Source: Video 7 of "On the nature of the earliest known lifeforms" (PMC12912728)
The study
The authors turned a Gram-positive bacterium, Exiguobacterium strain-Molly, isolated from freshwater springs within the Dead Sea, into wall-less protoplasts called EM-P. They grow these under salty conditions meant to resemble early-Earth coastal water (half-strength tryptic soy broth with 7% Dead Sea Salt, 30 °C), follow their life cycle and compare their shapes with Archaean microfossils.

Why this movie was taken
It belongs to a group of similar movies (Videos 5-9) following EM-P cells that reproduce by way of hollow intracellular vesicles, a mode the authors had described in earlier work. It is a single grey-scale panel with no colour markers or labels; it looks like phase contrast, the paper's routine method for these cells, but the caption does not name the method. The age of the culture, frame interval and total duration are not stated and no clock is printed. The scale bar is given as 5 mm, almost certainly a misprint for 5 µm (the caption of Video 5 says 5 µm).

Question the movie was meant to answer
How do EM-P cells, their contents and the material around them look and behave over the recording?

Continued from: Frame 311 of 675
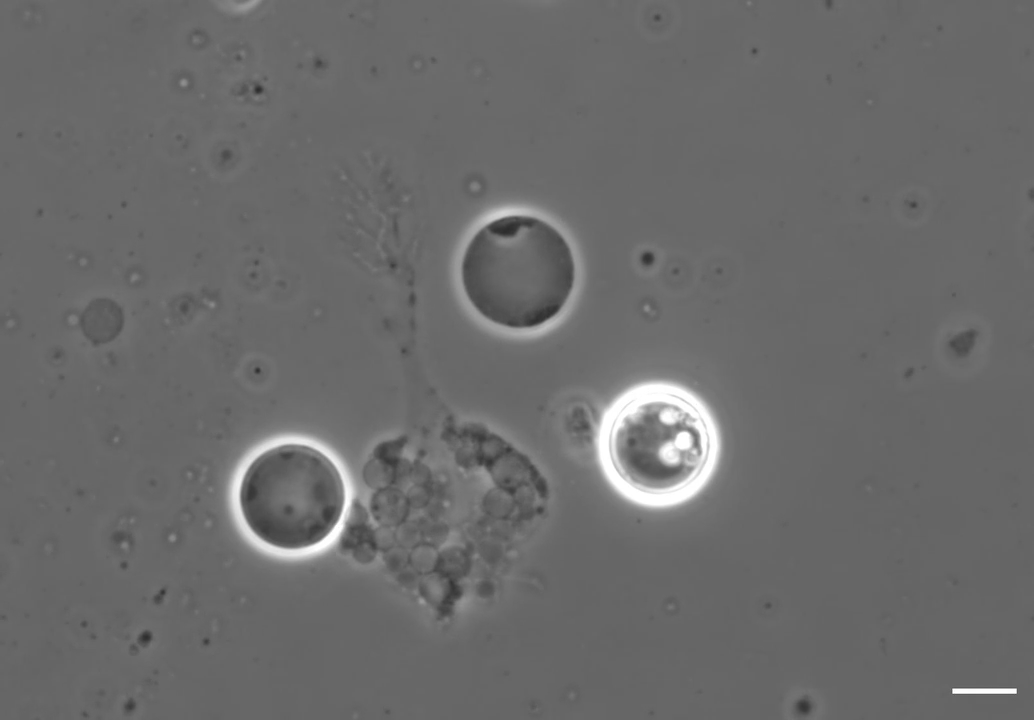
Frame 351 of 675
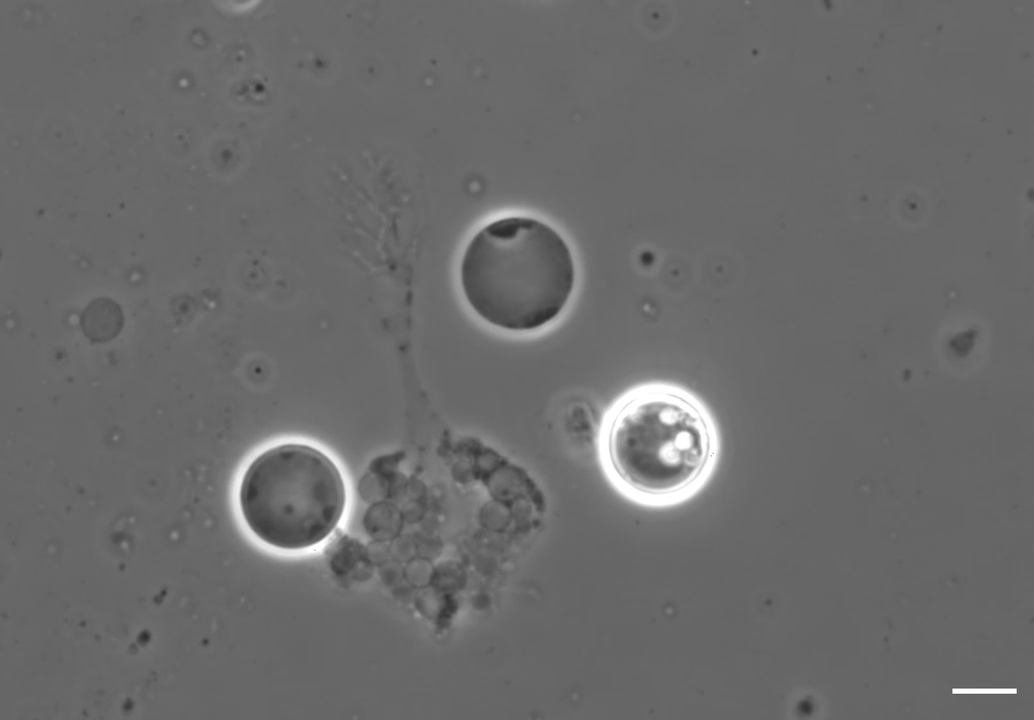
The vesicle cluster keeps sliding away from the tuft at nearly its previous rate, about another 1.1-1.3 µm, although loose granules now show no net drift at all. Something other than flow at their height must keep it moving, perhaps sliding along tilted glass. The remnant is yielding slightly: the vesicles opposite the arc move a little sideways as well, widening their separation from it by roughly 0.3 µm. Individual vesicles stay intact, so the weak points are probably the soft contacts between them.

The small clump beside the neighbouring pale protoplast now outruns the cluster, travelling gradually about 1.6-2 µm around that cell's rim. Its edge still lies against the cell's halo, and the cell does not move. The clump changes outline as it goes, so it may be rolling or pivoting on a mobile contact, since membranes without a wall can slide along each other; it is less firmly coupled to the cluster than its earlier, similar pace implied.

The beads near the tuft stay nearly fixed while the broad, faint lower link lengthens by about 0.9 µm, again fitting a drawn-out membrane funnel. All three protoplasts remain round, with no division or release.

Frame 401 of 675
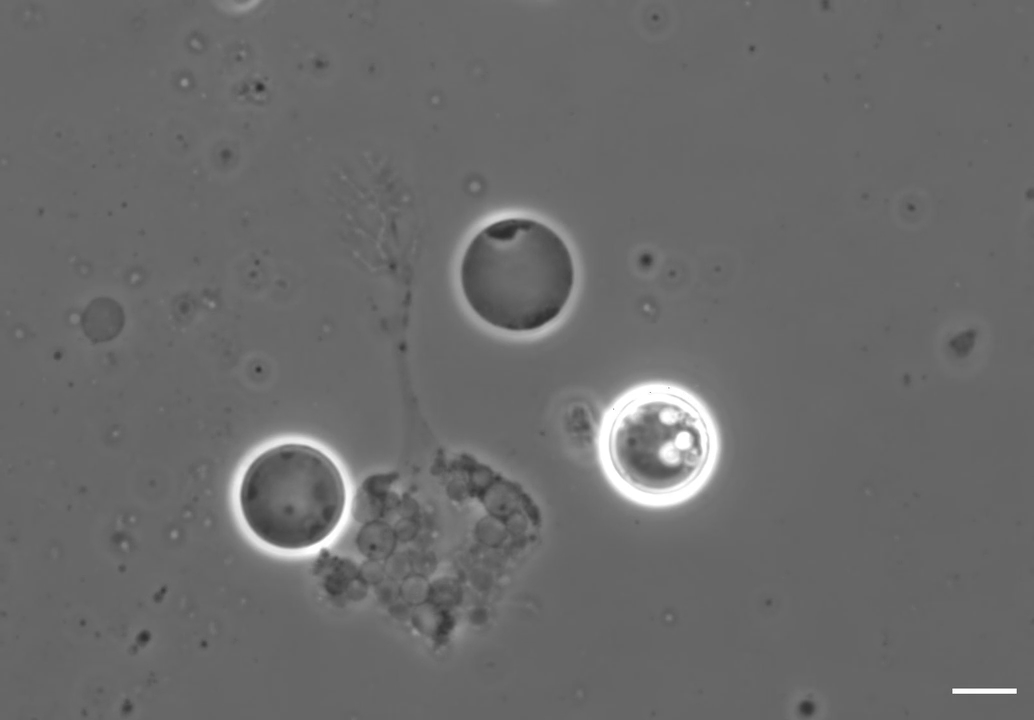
The vesicle cluster keeps sliding at about its earlier rate, another 1.2-1.5 µm away from the tuft, with loose granules still showing no net drift. The remnant goes on deforming slowly: the vesicles opposite the arc outpace it, so the two separate by another 0.2 µm and the cluster turns by about one to two degrees. No vesicle breaks away, so the yielding stays within the soft contacts.

The clump beside the neighbouring protoplast moves about 1.5-1.8 µm further around its rim. A beaded projection now shows on the clump where it meets the cell's halo. Its progress around the rim favours a sliding or rolling contact over pivoting on a fixed point, though the halo hides the contact itself.

The tuft base stays fixed while the lower link lengthens by more than 1 µm. It fans out toward both the arc and the opposite vesicles, fitting a drawn-out membrane sheet or funnel, and the cluster's upper end does not lag, so the link probably offers little resistance.

The dark body ranges over about 1 µm inside its large vesicle, crossing from one side toward the other and partly back, as expected of Brownian motion in a fluid lumen. The three protoplasts remain round and in place, with no division or release.

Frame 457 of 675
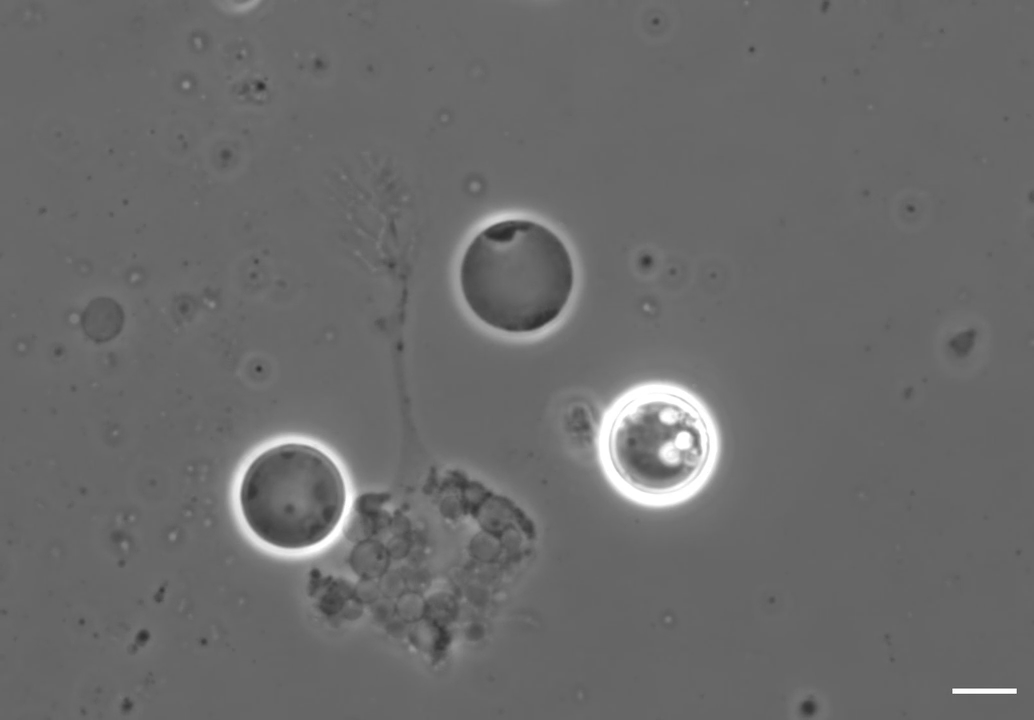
The vesicle cluster keeps sliding away from the tuft at an almost unchanged rate, another 1.2-1.7 µm. It still moves almost as one body, turning by one to two degrees while the arc and opposite vesicles keep nearly the same spacing, so the remnant is not coming apart.

The small clump, moving about 1.6 µm, now clears the neighbouring protoplast: its projection gradually draws away until a gap of roughly 1 µm opens beyond the cell's halo. The protoplast is neither pulled nor deformed, so any contact was weak, and no membrane bridge is visible.

The beads near the tuft stay fixed while the faint lower link lengthens by about 1.4 µm without breaking or slowing the cluster, as expected of fluid membrane drawn out under low tension. Single granules wander in various directions, as Brownian motion predicts, but together they show no net drift, so flow at their height does not explain the cluster's motion.

The dark body wanders inside its large vesicle, blurs briefly and reappears nearer the opposite side, again fitting Brownian motion in a fluid lumen. The three protoplasts remain intact, with no division or release.

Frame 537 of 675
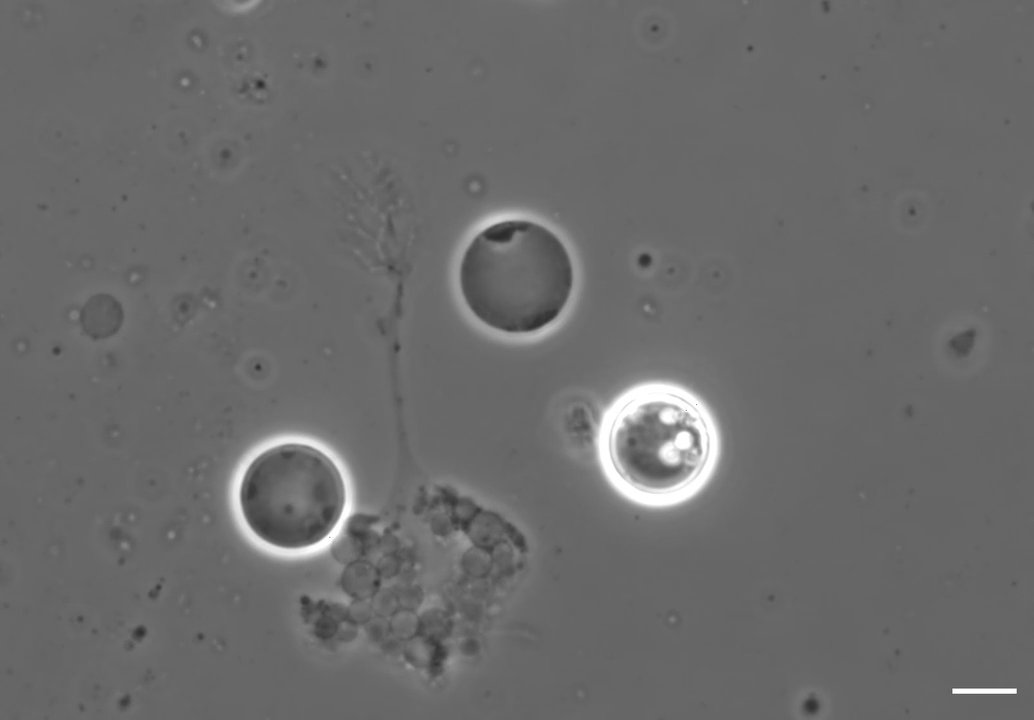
The vesicle cluster keeps sliding away from the tuft, roughly another 1.3-1.9 µm, but over a longer interval, so per frame it advances about a quarter to a third more slowly than before. It also moves obliquely, turning by about two degrees and carrying its opposite vesicles and the small clump along and past the neighbouring pale protoplast, while the arc lags and the two sides spread by another 0.2 µm. The pale protoplast is neither displaced nor dented, so any contact offers weak adhesion.

Flow is not what carries it: loose granules have no consistent net drift, and the small pale disc and some bodies on the tuft's far side creep a few tenths of a micrometre back the other way. Tension in the lengthening link may contribute to the slowing, though a fading external push would look the same.

The lower link lengthens by about 1 µm without breaking and swings sideways after the cluster, supporting real attachment. The dark body stays visible near one side of its vesicle, wandering less than before, so transient membrane adhesion is possible. The three protoplasts stay intact, with no division or release.

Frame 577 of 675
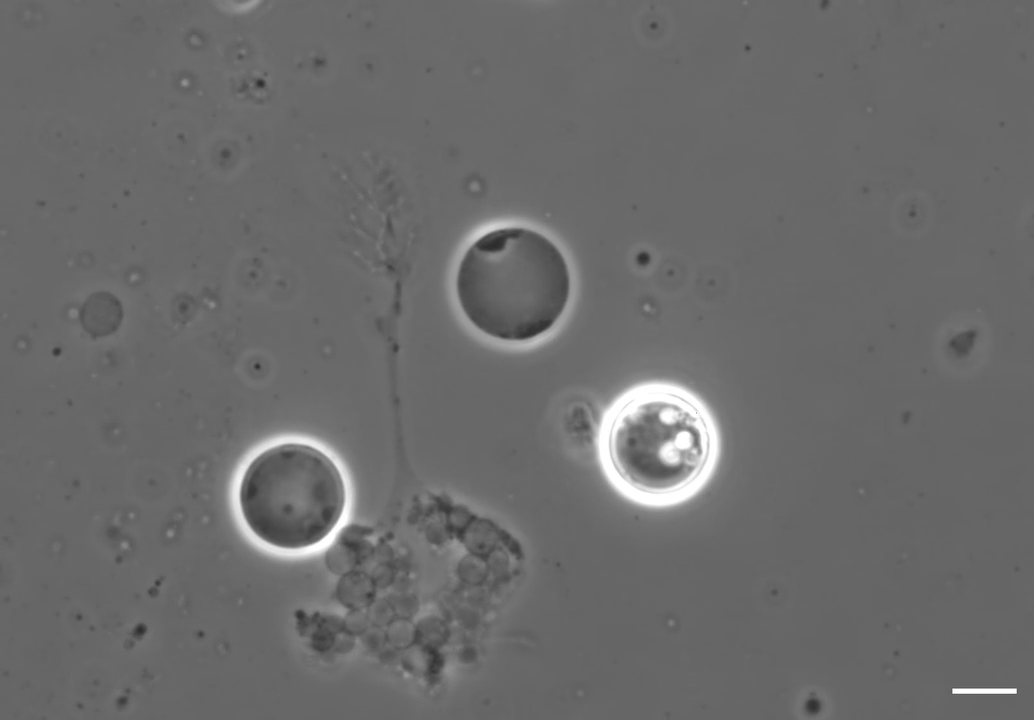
The pale protoplast near the tuft moves again after a long rest, about 0.65 µm in the same direction as the vesicle cluster, mostly within the second half of the interval. The cell stays round, but its cytoplasmic cap and the dense patch across from it both shift a few degrees along the membrane, toward the same side. That fits rolling over the glass better than spinning in place, though sliding contents are possible. Granules around it show no matching drift and the cluster does not speed up, so a shared flow is unlikely; release of a weak adhesion, letting the cell roll a short way, is my guess. The other two protoplasts remain held in place, presumably by adhesion.

The cluster moves another 0.7-1 µm almost as one body, still turning slightly, at about the same speed per frame as in the last interval. The link stretches by a similar amount without breaking while the tuft base stays fixed. Beside the neighbouring protoplast, a vesicle slides further clear of the cell's halo, and neither deforms, again indicating weak contact. No division, lysis or release is visible.

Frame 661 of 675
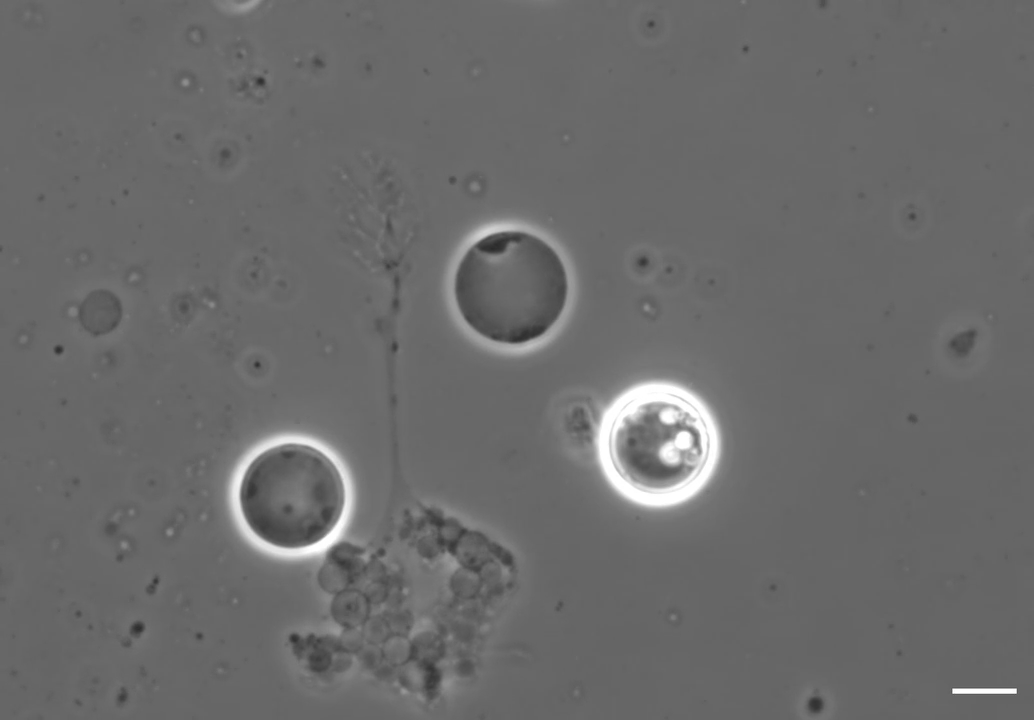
The vesicle cluster keeps sliding away from the tuft, about a fifth more slowly per frame than in the last interval, and it keeps turning. Vesicles on the side facing the neighbouring pale protoplast and the small clump beyond them travel about 1.5-1.8 µm, while the arc and lower tip travel about 1.2-1.3 µm. This graded movement, with little rearrangement, fits a cohesive remnant rotating by another two to three degrees, probably because the pull on it, or resistance from the link and the glass, is uneven across it. Loose granules still show almost no net drift, so flow at their height is not the driver.

The link lengthens by roughly 1 µm and swings with the cluster without breaking, while the tuft base stays fixed, again fitting soft membrane being drawn out.

In the large vesicle opposite the arc, the dark body moves from one side to near the centre. This weakens my suggestion that it had adhered to the membrane; its viability remains unknown.

The pale protoplast near the tuft drifts only about 0.3 µm, slower than before, and the other two stay put. All three remain intact, with no division or release.

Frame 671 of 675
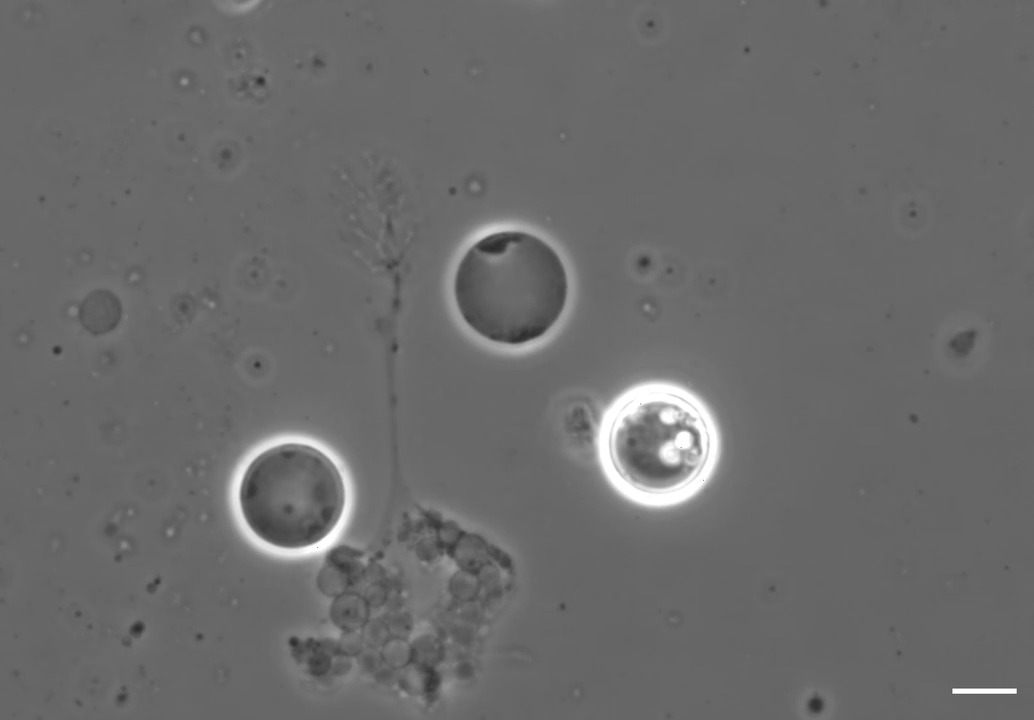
The system has barely changed over this short interval: the vesicle cluster creeps about another 0.2-0.3 µm away from the tuft, without vesicles opening or separating. The tuft base stays fixed and the link remains unbroken, its lower end fanning toward both the arc and the opposite vesicles, as expected of soft membrane still being drawn out from a shared remnant. The dark body stays near the centre of its vesicle, so there is still no sign of release.

All three protoplasts remain round and in place, with their contents similarly arranged. The frames I have followed therefore show stable wall-less cells beside a cohesive vesicle remnant that moves passively. Flow helped to carry it at first, but it kept going after the loose granules had stopped, so what drives it later is unknown. The mother cell's opening preceded this recording and is seen in the earlier Videos 5 and 6 of the same field; whether the vesicles or dark bodies are viable offspring is unresolved.

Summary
EM-P protoplasts have no cell wall, so membrane tension and internal pressure keep each one round. Three spheres, about 7-9 µm across if the bar is 5 µm, stay intact from frame 1 to 671. (The same cell spans 1.25 bars in Video 5 and nearly 1.8 here, so absolute sizes are uncertain by about 40%.) Two have pale interiors with dense material against the membrane, probably cytoplasm displaced by a large hollow vesicle. The third is dense and holds several inclusions.

Beside them lies a cluster of vesicles 1.5-3 µm wide, partly bounded by a dense arc. It is one opened mother cell: Videos 5 and 6 show it earlier in the same field, already ruptured on one side. It creeps until about frame 47, then slides away from the filament tuft, about 16-17 µm by frame 671, slowing from about 0.04 to 0.015-0.02 µm per frame. It stays cohesive, but after about frame 267 the arc and opposite vesicles spread by about 1 µm, and from about 351 it turns by nearly 10°. The link to the fixed tuft lengthens from roughly 6-7 µm at frame 117 to 19 µm without breaking.

Loose granules drift the same way only from about frame 47, when the focus was changed, to about 300. Flow therefore helped at first, but it cannot explain the later half of the movement. Sliding along slightly tilted glass is one guess. One pale protoplast also moves about 2.5 µm, mostly in two episodes (201-311 and 537-577), the second without granule drift. Real durations are unknown.

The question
The movie answers this partly. The cells are stable: all three keep their shape across frames 1-671, and their contents rearrange little. Refocusing up to frame 117 reveals much of the detail, so it should not be read as growth. The surrounding material does the moving: the vesicle cluster travels nearly as a unit and draws out a long strand (frames 67, 117, 267, 457, 671).

Hollow vesicles and a partial envelope are the aftermath of a cell that filled with vesicles and lysed, as the authors describe for intracellular reproduction (PMC10963365). They also report lysis without daughter release, so the remains alone do not prove reproduction. I saw no vesicle formation, mother-cell lysis, division or daughter release in this movie, and it cannot show whether any vesicle or dark body is viable.

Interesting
1. The tuft-cluster link becomes a thin, straight, beaded thread with a funnel at the cluster (frames 267-671). Attachment is well supported: in Video 6 the tuft's filaments lengthen from the envelope's edge, and in Video 8, the same field later, the thread shortens by several micrometres as the cluster moves back, yet stays straight. That suggests tension and elastic recoil. It could be membrane fed by lipid from the remnant, or a stretchy DNA or polymer strand, since such cultures release much DNA (PMC10963365). Membrane and DNA dyes, DNase treatment and controlled flow would test this.

2. A dark body changes position within one large vesicle and was never seen to leave (frames 201-671). Brownian motion in a fluid lumen is likely; whether it is a daughter cell is unknown. Particle tracking would test free diffusion, while DNA and viability stains, then isolation and culture, would test whether it is a daughter.

3. A small clump slides around a protoplast and separates by frame 457 without visible fusion or deformation. Wall-less membranes may adhere only weakly in this medium, perhaps because of surface charge or coating. I am moderately sure contact was weak, but the halo hides it. Optical tweezers and lipid-mixing assays at varied salt, especially magnesium and calcium, would test this.

